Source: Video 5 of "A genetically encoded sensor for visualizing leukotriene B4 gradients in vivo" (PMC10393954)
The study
The authors build GEM-LTB4, a green fluorescent sensor made from the human LTB4 receptor BLT1 and designed to brighten when it binds LTB4, a lipid that attracts leukocytes. They test it in cultured cells and in living zebrafish larvae.

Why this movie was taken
To test the sensor on LTB4 made by the animal itself. Larvae (3-4 days old) were wounded on the ventral tail fin, kept 90 min in isotonic medium with arachidonic acid (used to attract leukocytes), mounted in hypotonic agarose, and given the calcium ionophore A23187 (100 µM) during confocal imaging. Title cards separate two parts. Part a: larvae with the calcium sensor GCaMP7s and red mKate2 in neutrophils. Part b: sensor in basal epithelial cells; rows are GEM-LTB4 (top), GEM-LTB4mut, which cannot bind LTB4 (middle), and GEM-LTB4 plus zileuton, a 5-lipoxygenase inhibitor (bottom). Columns are green sensor, pseudo-coloured green/red ratio (red is membrane mKate2, for normalisation), and brightfield (BF). Scale bar in b 50 µm; the printed clock is probably min:s. Frame interval not stated.

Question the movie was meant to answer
Do neutrophil calcium (a) and the epithelial sensor signal (b) change after A23187, where and when, and do the three rows differ?

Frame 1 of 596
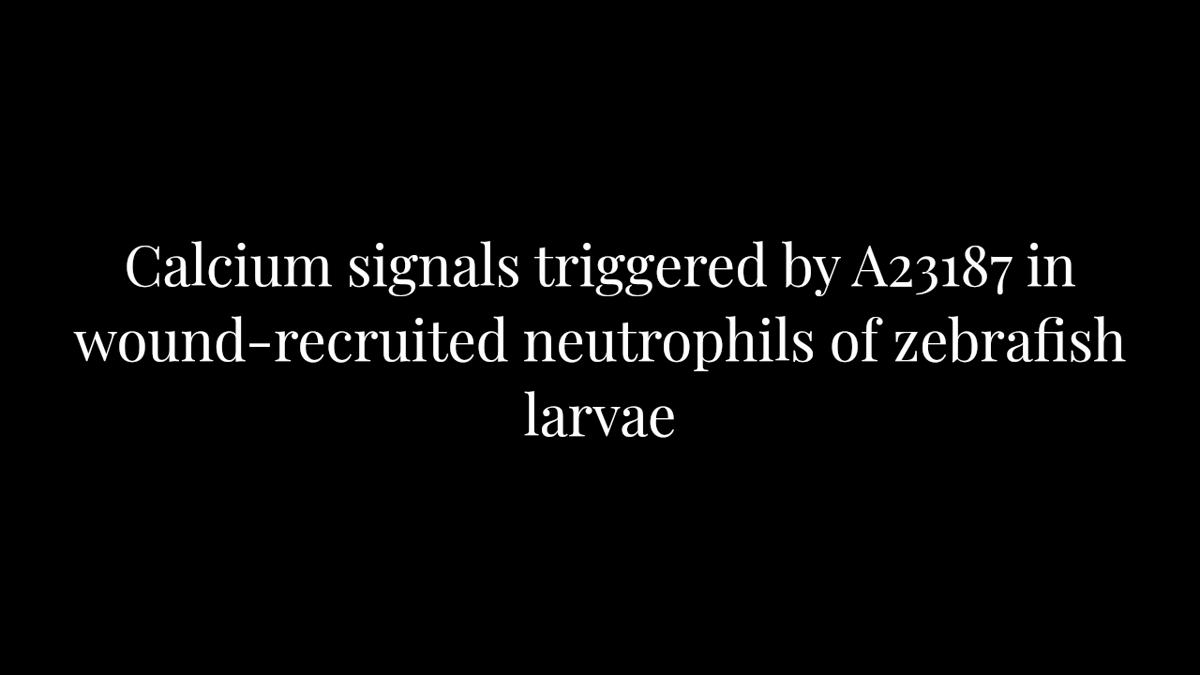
The system is the wounded tail fin of a zebrafish larva, a thin fold of two-layered epidermis that neutrophils enter when it is damaged. Neutrophils are the likely main source of LTB4 here. In leukocytes generally, a rise in cytosolic calcium sends cytosolic phospholipase A2 and 5-lipoxygenase to the nuclear membrane, where arachidonic acid is released and oxidised to LTA4, which LTA4 hydrolase converts to LTB4. The lipid then diffuses out and binds BLT1 on neighbouring neutrophils, drawing in more of them.

The experiment forces this pathway on. Arachidonic acid gathers neutrophils at the wound and may also supply substrate, while A23187 carries calcium across membranes without needing a receptor. The move from isotonic medium to hypotonic agarose probably helps too: osmotic swelling stretches the nuclear membrane, which together with calcium recruits phospholipase A2 [PMC12916771]. Part a asks whether the recruited neutrophils, marked by mKate2, really do raise their calcium, as GCaMP7s would report. Part b asks whether nearby basal epithelial cells, carrying GEM-LTB4 on their surface, then detect LTB4. The ionophore can act on every cell, so calcium alone would not prove LTB4 release; the non-binding mutant and zileuton test that.

This opening card announces calcium signals in wound-recruited neutrophils but shows no tissue, so resting calcium, neutrophil positions and any response remain unseen.

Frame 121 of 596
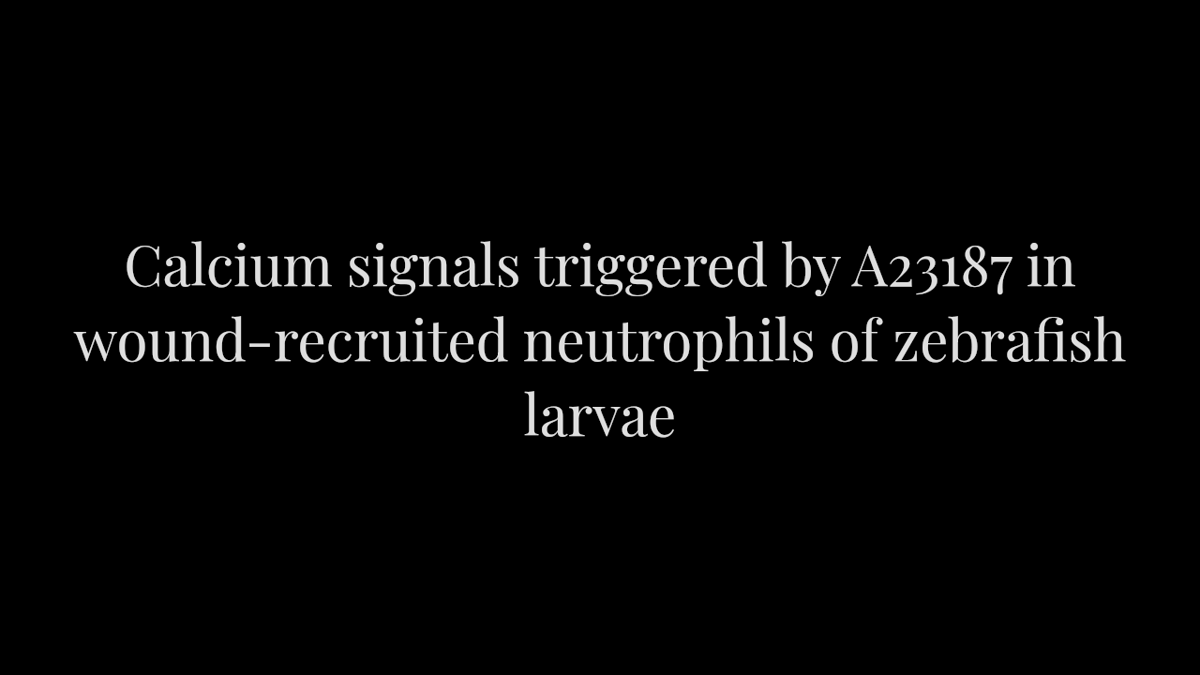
No tissue has appeared yet: the title card is only starting to fade, so neither the neutrophils nor the fin can be said to have done anything, and these frames do not count as experimental time before or after A23187.

The first images of part a will need to show how calcium stands in the mKate2-marked neutrophils before the ionophore acts. Neutrophils crawling at a wound often have brief calcium flickers of their own, so a few bright GCaMP7s cells at the start would not be a drug response. An ionophore effect should instead raise GCaMP7s in most neutrophils within a short window and keep it up, while mKate2 stays steady. If the drug has to diffuse through agarose and skin, the cells may respond one after another rather than together.

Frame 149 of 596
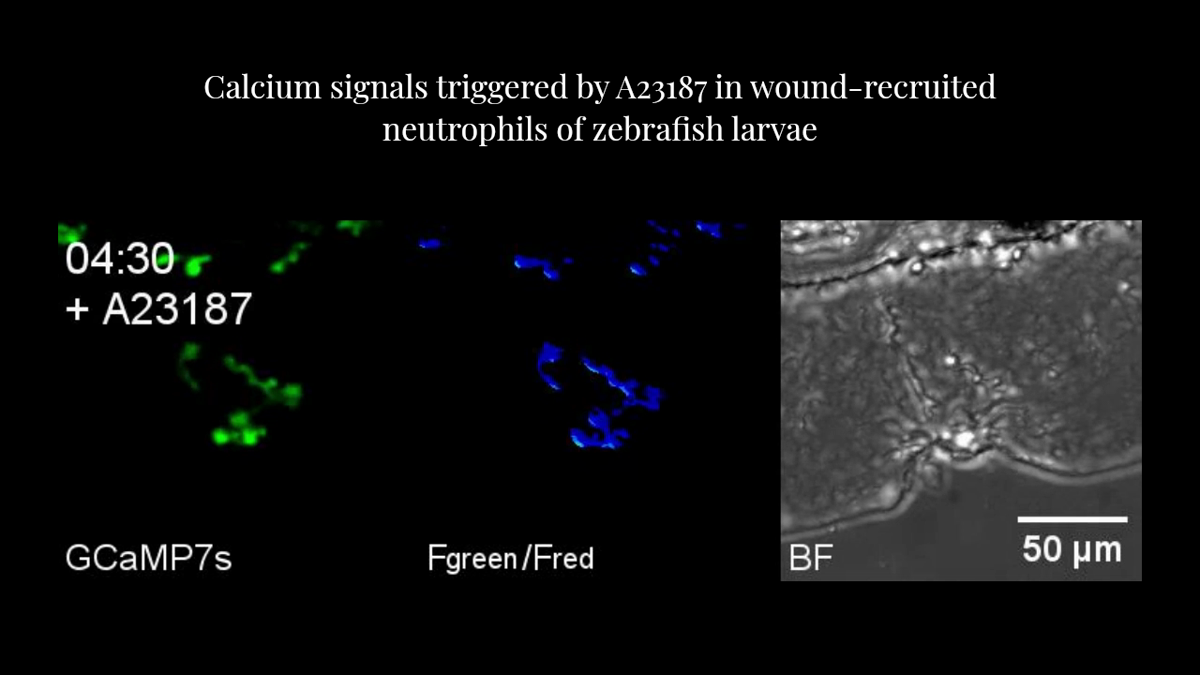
Neutrophils have gathered at the wound and are still crawling, but their calcium is mostly low, and A23187, labelled as added from 03:00, has not yet produced a general rise. Some form a cluster at the notch in the fin edge, and others lie along the base of the fin, probably still on their way from the body. Between 01:30 and 04:30 the cells in the fin rearrange and lengthen into thin, bent shapes, as migrating neutrophils do when they squeeze through tissue.

Before the drug, at 01:30, part of the wound cluster had a raised GCaMP7s/mKate2 ratio and brighter GCaMP7s itself, so this was a real calcium rise. By 03:00 the high ratio is gone and only thin cell edges stand out, which may come from movement between the two channel exposures. The brief signal fits known behaviour: in other wounded zebrafish, migrating neutrophils show small calcium fluctuations and those reaching the wound core show larger, whole-cell fluxes [PMC7372224]. The ionophore probably has yet to reach the cells or load enough calcium.

The epidermis around the notch is puckered into radiating folds, consistent with contraction that has drawn the wound closed.

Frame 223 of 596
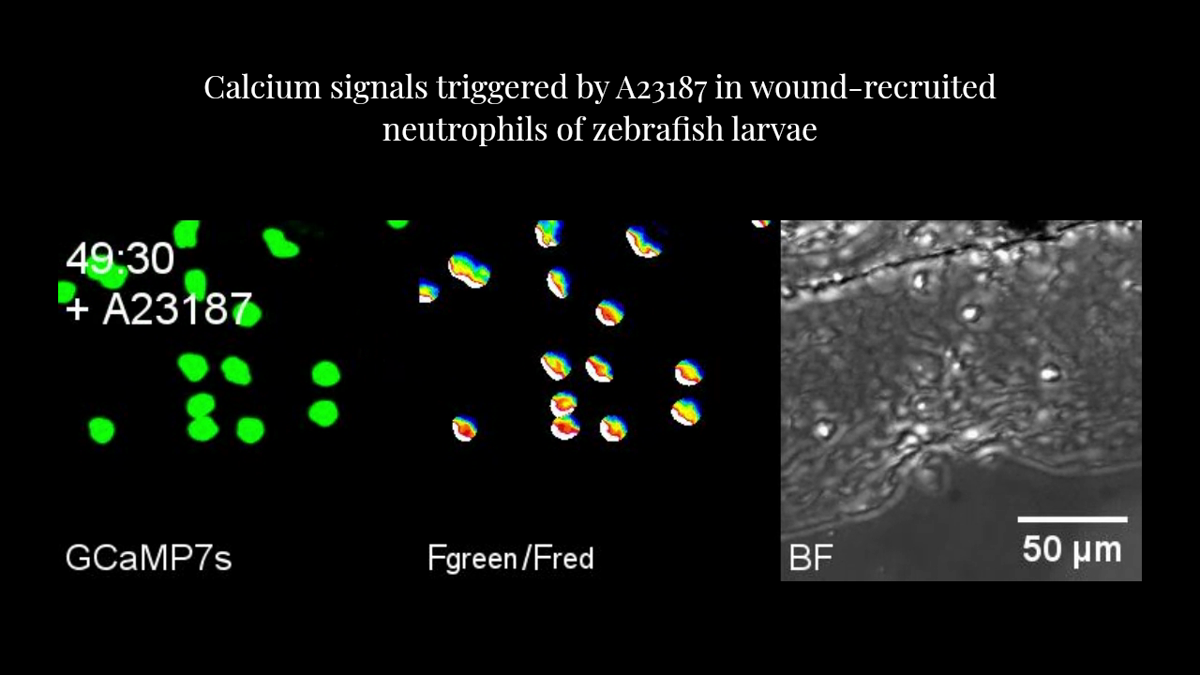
A23187 has now flooded the neutrophils with calcium, and they have stopped crawling. The wound cluster first had one more brief rise, at 06:00-07:30, which was gone by 09:00 and so was probably its own signal. The lasting rise began in the fin near the wound at about 15:00; by 19:30 GCaMP7s and its ratio to mKate2 had jumped in most neutrophils there. Those at the fin base climbed from about 24:00 and were mostly high by 31:30, the last by about 37:30. In other zebrafish wounds A23187 likewise raised calcium first in clustered wound neutrophils, then in migrating cells farther away, which arrested [PMC7372224]. The ionophore may enter first through the wound or thin fin margin, or wound neutrophils may be more sensitive. The signal then stays high, though display saturation hides any further change.

Shape follows calcium: the first responders were still elongated at 19:30, then the cluster separated into cells that rounded up and by 49:30 moved only about 1 µm or less between time points. Sustained calcium probably disrupts the front-rear polarity of actin and myosin; toxicity is also possible. The ratio is high on the same side of every cell, so a channel offset probably explains bright edges, though not the whole-cell rises.

The epidermis changes too. From about 31:30 the fin margin roughens into folds and small rounded profiles well beyond the marked neutrophils, probably a calcium or osmotic response of its own.

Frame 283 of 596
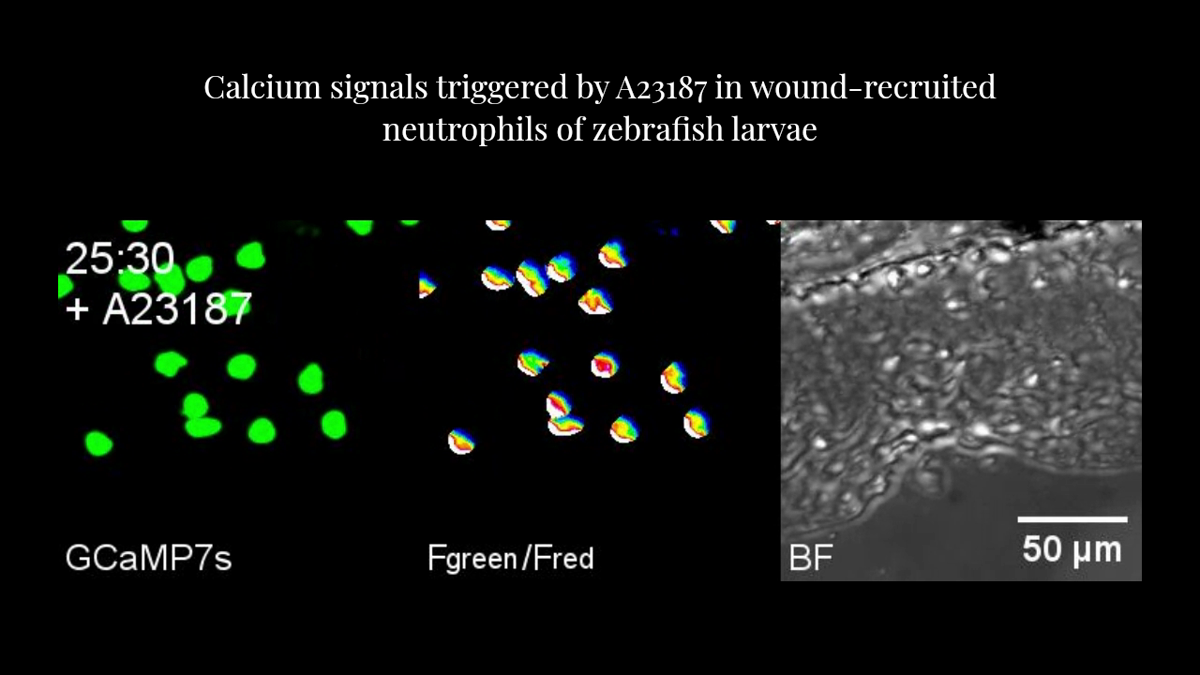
The neutrophils stay calcium-loaded with almost no directed travel, yet they are not inert. The clock has passed the hour, so 25:30 comes 36 min after 49:30, and the wound cells have now kept GCaMP7s and its ratio high for over an hour. A23187 probably keeps leaking calcium in faster than pumps can remove it, although the saturated display could hide a slow decline.

Most cells near the notch shift only about 3-11 µm, far less than crawling neutrophils normally cover. One bends into a two-lobed form around 13:30 and then compacts, while another lengthens at 19:30 and rounds again. Neutrophils at the fin base also jostle and separate. Their actin and myosin therefore still work but seem unable to sustain a front. This activity, and the retained GCaMP7s, weakens my earlier suggestion of toxicity, at least as outright lysis.

The epidermis keeps remodelling while the neutrophils stand still: folds and rounded profiles spread from the fin margin inward around the notch. Too few marked neutrophils lie there to account for them, so epidermal contraction or swelling is likely.

Sustained calcium need not mean sustained LTB4: in other leukocytes, 5-lipoxygenase output often fades within minutes. Part b must show release.

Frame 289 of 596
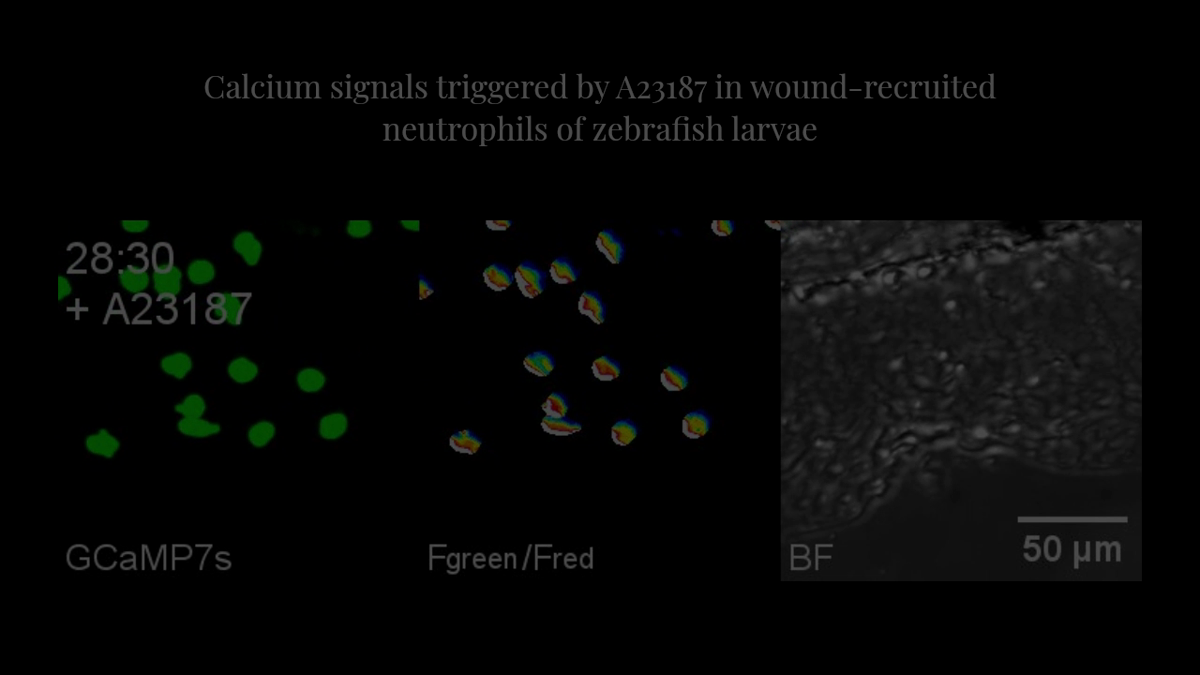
The neutrophils stay calcium-loaded and largely in place to the end of part a. The whole picture dims together, labels included, because the clip is fading out, so this is not calcium falling. Over the last three minutes, to 28:30, most cells near the notch move only about 1-3 µm, but their edges still work: the outermost one turns from round to lobed with short projections, and a neutrophil toward the fin base stretches out. Actin probably still pushes out local protrusions that never settle into one lasting front, and such movement argues further against cell death.

Part a thus shows that the first requirement for LTB4 synthesis, high calcium in the wound-recruited neutrophils, is met for over an hour. It does not show 5-lipoxygenase activity or LTB4. GCaMP7s reports only from neutrophils here, so calcium entry into the epidermis, also likely with an ionophore, goes unseen. No vehicle-treated larva is shown either, so the link to A23187 rests on timing.

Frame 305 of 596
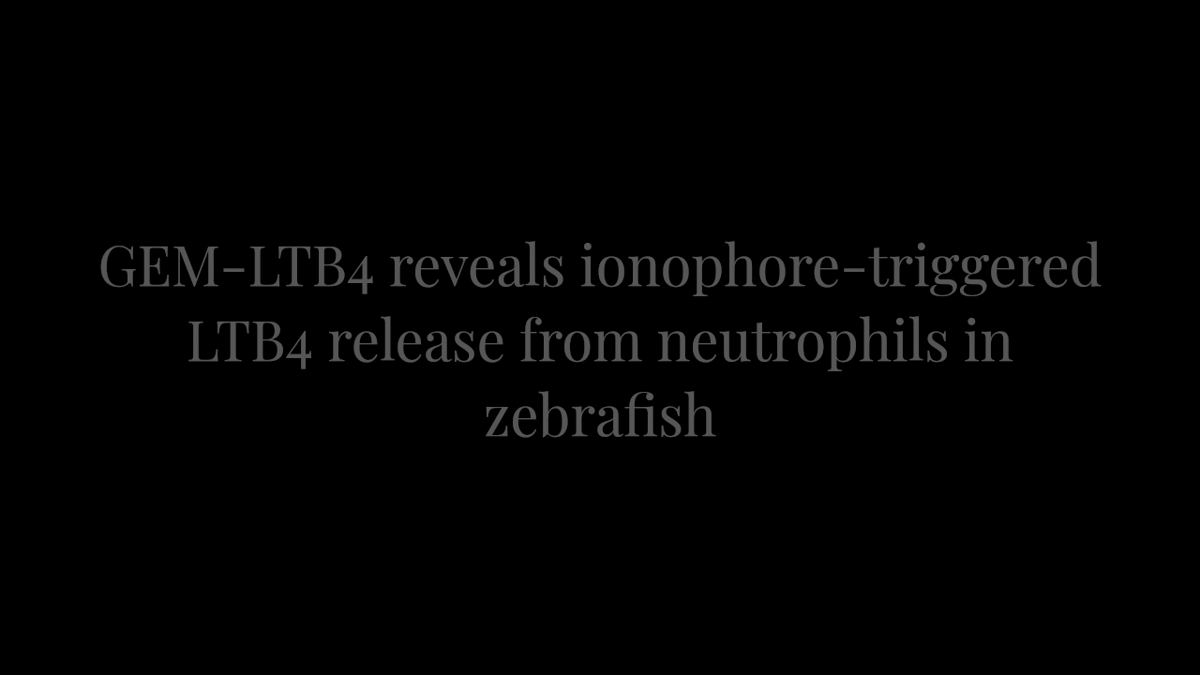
No living tissue is visible here; part b's title card has replaced the neutrophils, so this interval shows nothing about LTB4 yet.

The detector now becomes the basal epithelium, whose cells carry GEM-LTB4 facing the fluid around the neutrophils. If calcium-loaded neutrophils release LTB4, the ratio should rise first in epithelium close to them and then spread or fade as the lipid diffuses and is broken down. A rise in all three rows would instead point to calcium, pH or cell-shape effects on the fluorophores.

The title names neutrophils as the source, but the listed controls test less than that. The mutant tests whether the signal needs LTB4 binding, and zileuton whether it needs 5-lipoxygenase, in whichever cell holds it. Macrophages could contribute, and epithelial cells might convert neutrophil-derived LTA4 to LTB4. Proximity to neutrophils would support the title, whereas removing them would test it directly.

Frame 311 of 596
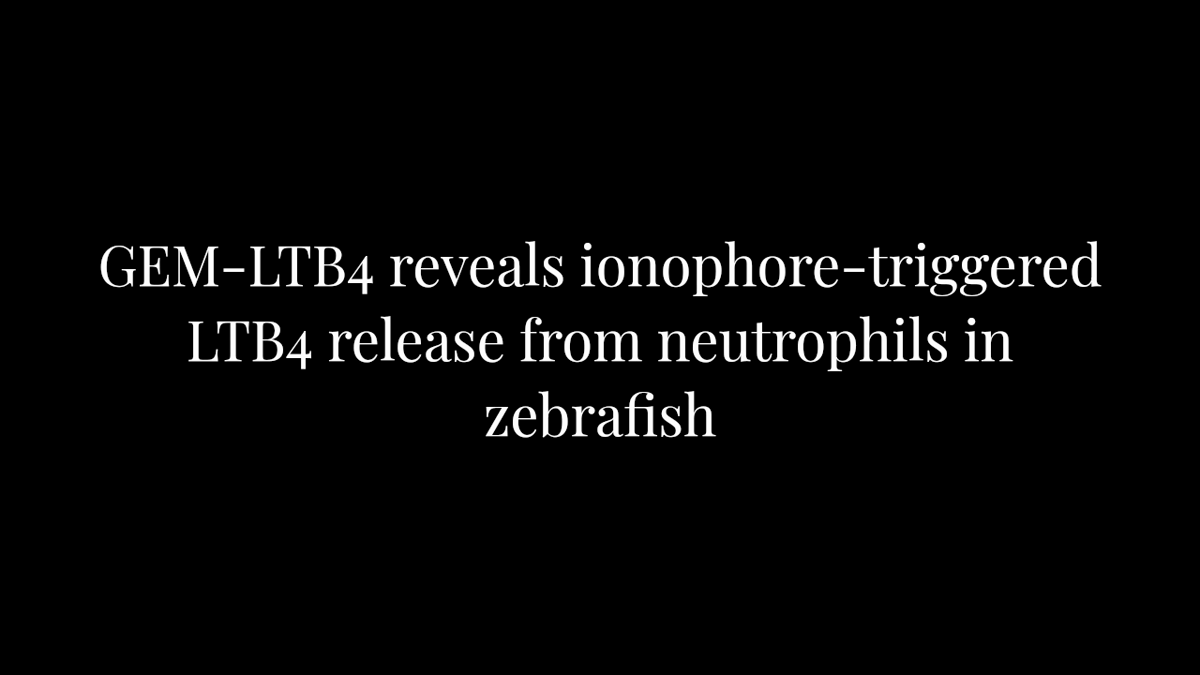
Neither the epidermis nor the neutrophils can be seen yet. The part b title has only come up to full brightness, so this interval adds no evidence for or against LTB4 release.

Part a does give a rough timing test for what follows. Wound neutrophils gained calcium between 12:00 and 19:30, and those at the fin base several minutes later. If that calcium drives LTB4 synthesis, GEM-LTB4 in the basal epithelium should brighten at about that time or soon after, probably near the wound first. The comparison is loose, because part b uses other larvae and the drug may reach them at a different pace. The level before the drug also matters: arachidonic acid and the wound may already have raised LTB4 somewhat, so a high starting ratio in the GEM-LTB4 row would leave less room for a further rise.

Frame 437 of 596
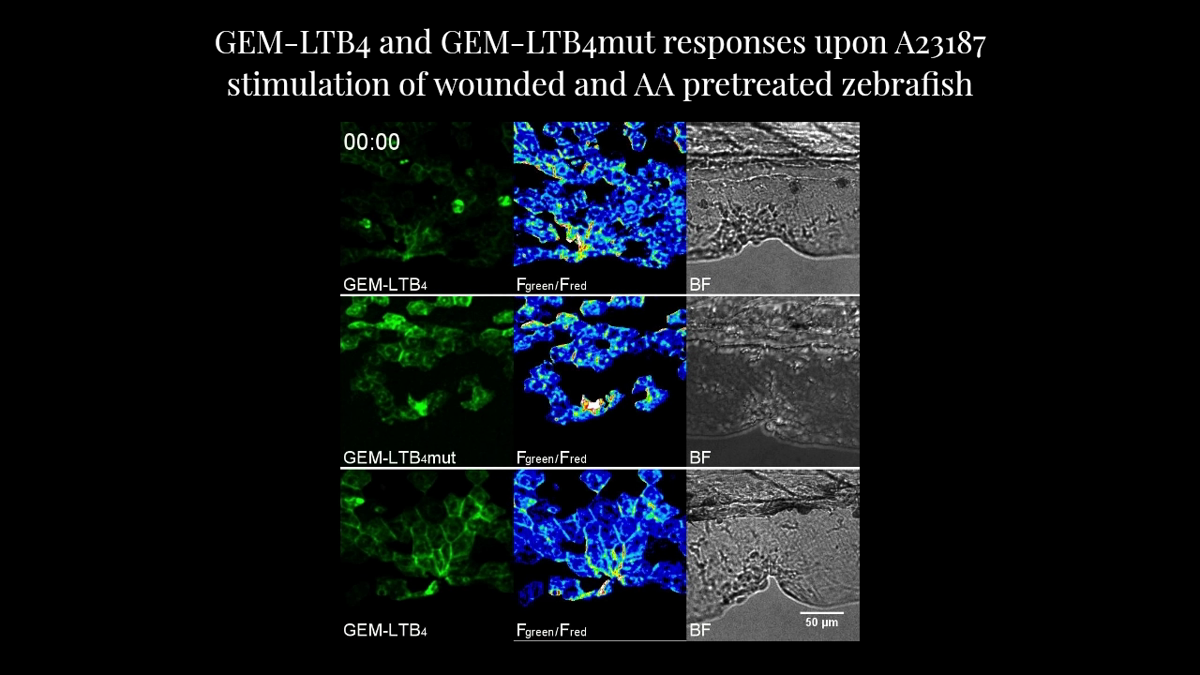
Before A23187, most basal epithelial cells report a low ratio in all three larvae, so GEM-LTB4 has room to brighten. Any LTB4 left from wounding and arachidonic acid is apparently too little, or too brief, to raise the sensor widely, although larvae without such treatment would be needed to show that.

A small patch of epithelium at the wound notch already has a high ratio in every row. It saturates the display in GEM-LTB4mut, which cannot bind LTB4, so this patch alone is not evidence of LTB4. Compressed or damaged cells, autofluorescence or weak mKate2 could each produce it. The useful test is therefore change from this starting point.

Epithelial cells in the bottom larva are elongated and converge on the notch, consistent with the sheet having been drawn in during closure. Granular cells crowd the notch in the top larva's brightfield; these are probably recruited leukocytes, but no neutrophil marker confirms it. Gaps between sensor-bearing cells probably reflect mosaic expression, and nothing can be read there.

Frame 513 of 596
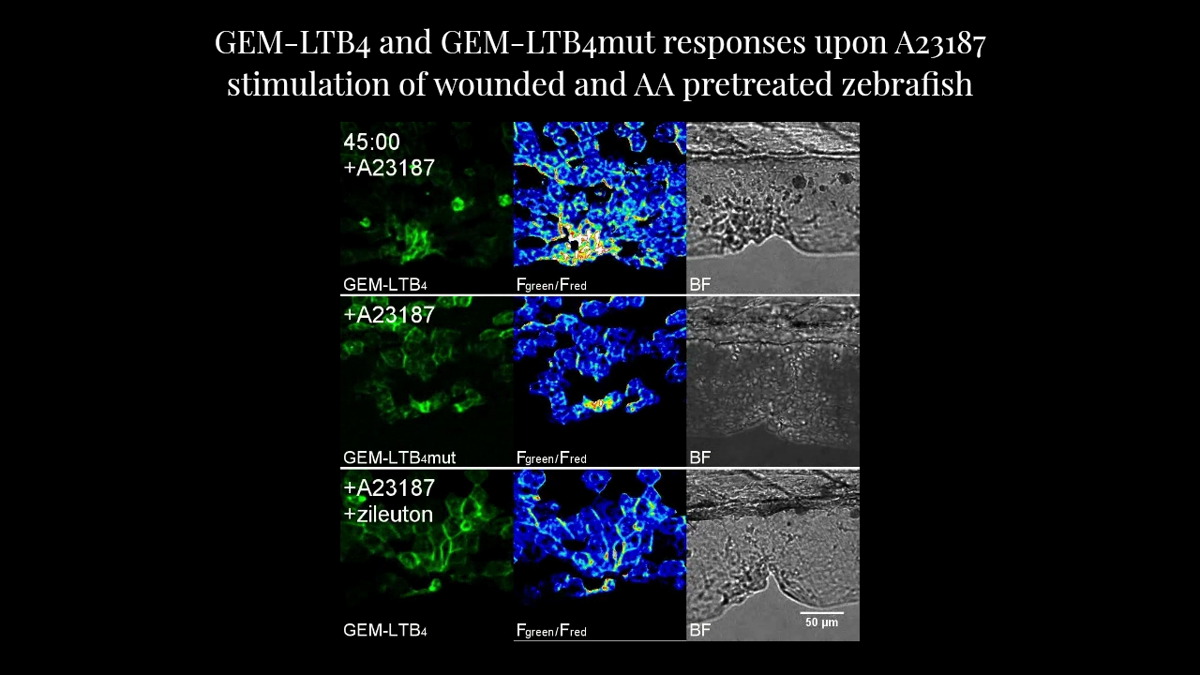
The basal epithelium beside the wound is now probably sensing newly made LTB4. In the GEM-LTB4 larva the ratio stays near or slightly below its starting level through 40:30, turns up at the notch by 42:00, then climbs steeply to 45:00, saturating in places; raw GEM-LTB4 there about doubles over the same few minutes. The strongest rise overlaps the cluster of granular, probable leukocytes, while most distant epithelium stays low, as expected for a local source whose lipid is diluted or broken down with distance.

The controls do not follow. The mutant's hot patch weakens by 30:00 and then only widens a little along the fin edge, from about 26 to 35 µm. With zileuton the marginal cells pull away from the sheet at the notch and some borders shift, but the ratio drifts down overall. This favours LTB4 binding and 5-lipoxygenase activity over a general ionophore effect on fluorescence, though each row is one larva.

The rise comes about 25 min later than neutrophil calcium did in part a. Slower drug entry, or LTB4 building up to the sensor's threshold, could explain that. The wound edge of the GEM-LTB4 larva also draws into a sharper point between 37:30 and 45:00, so contraction may add to the signal, but red normalisation and the local doubling argue against contraction alone.

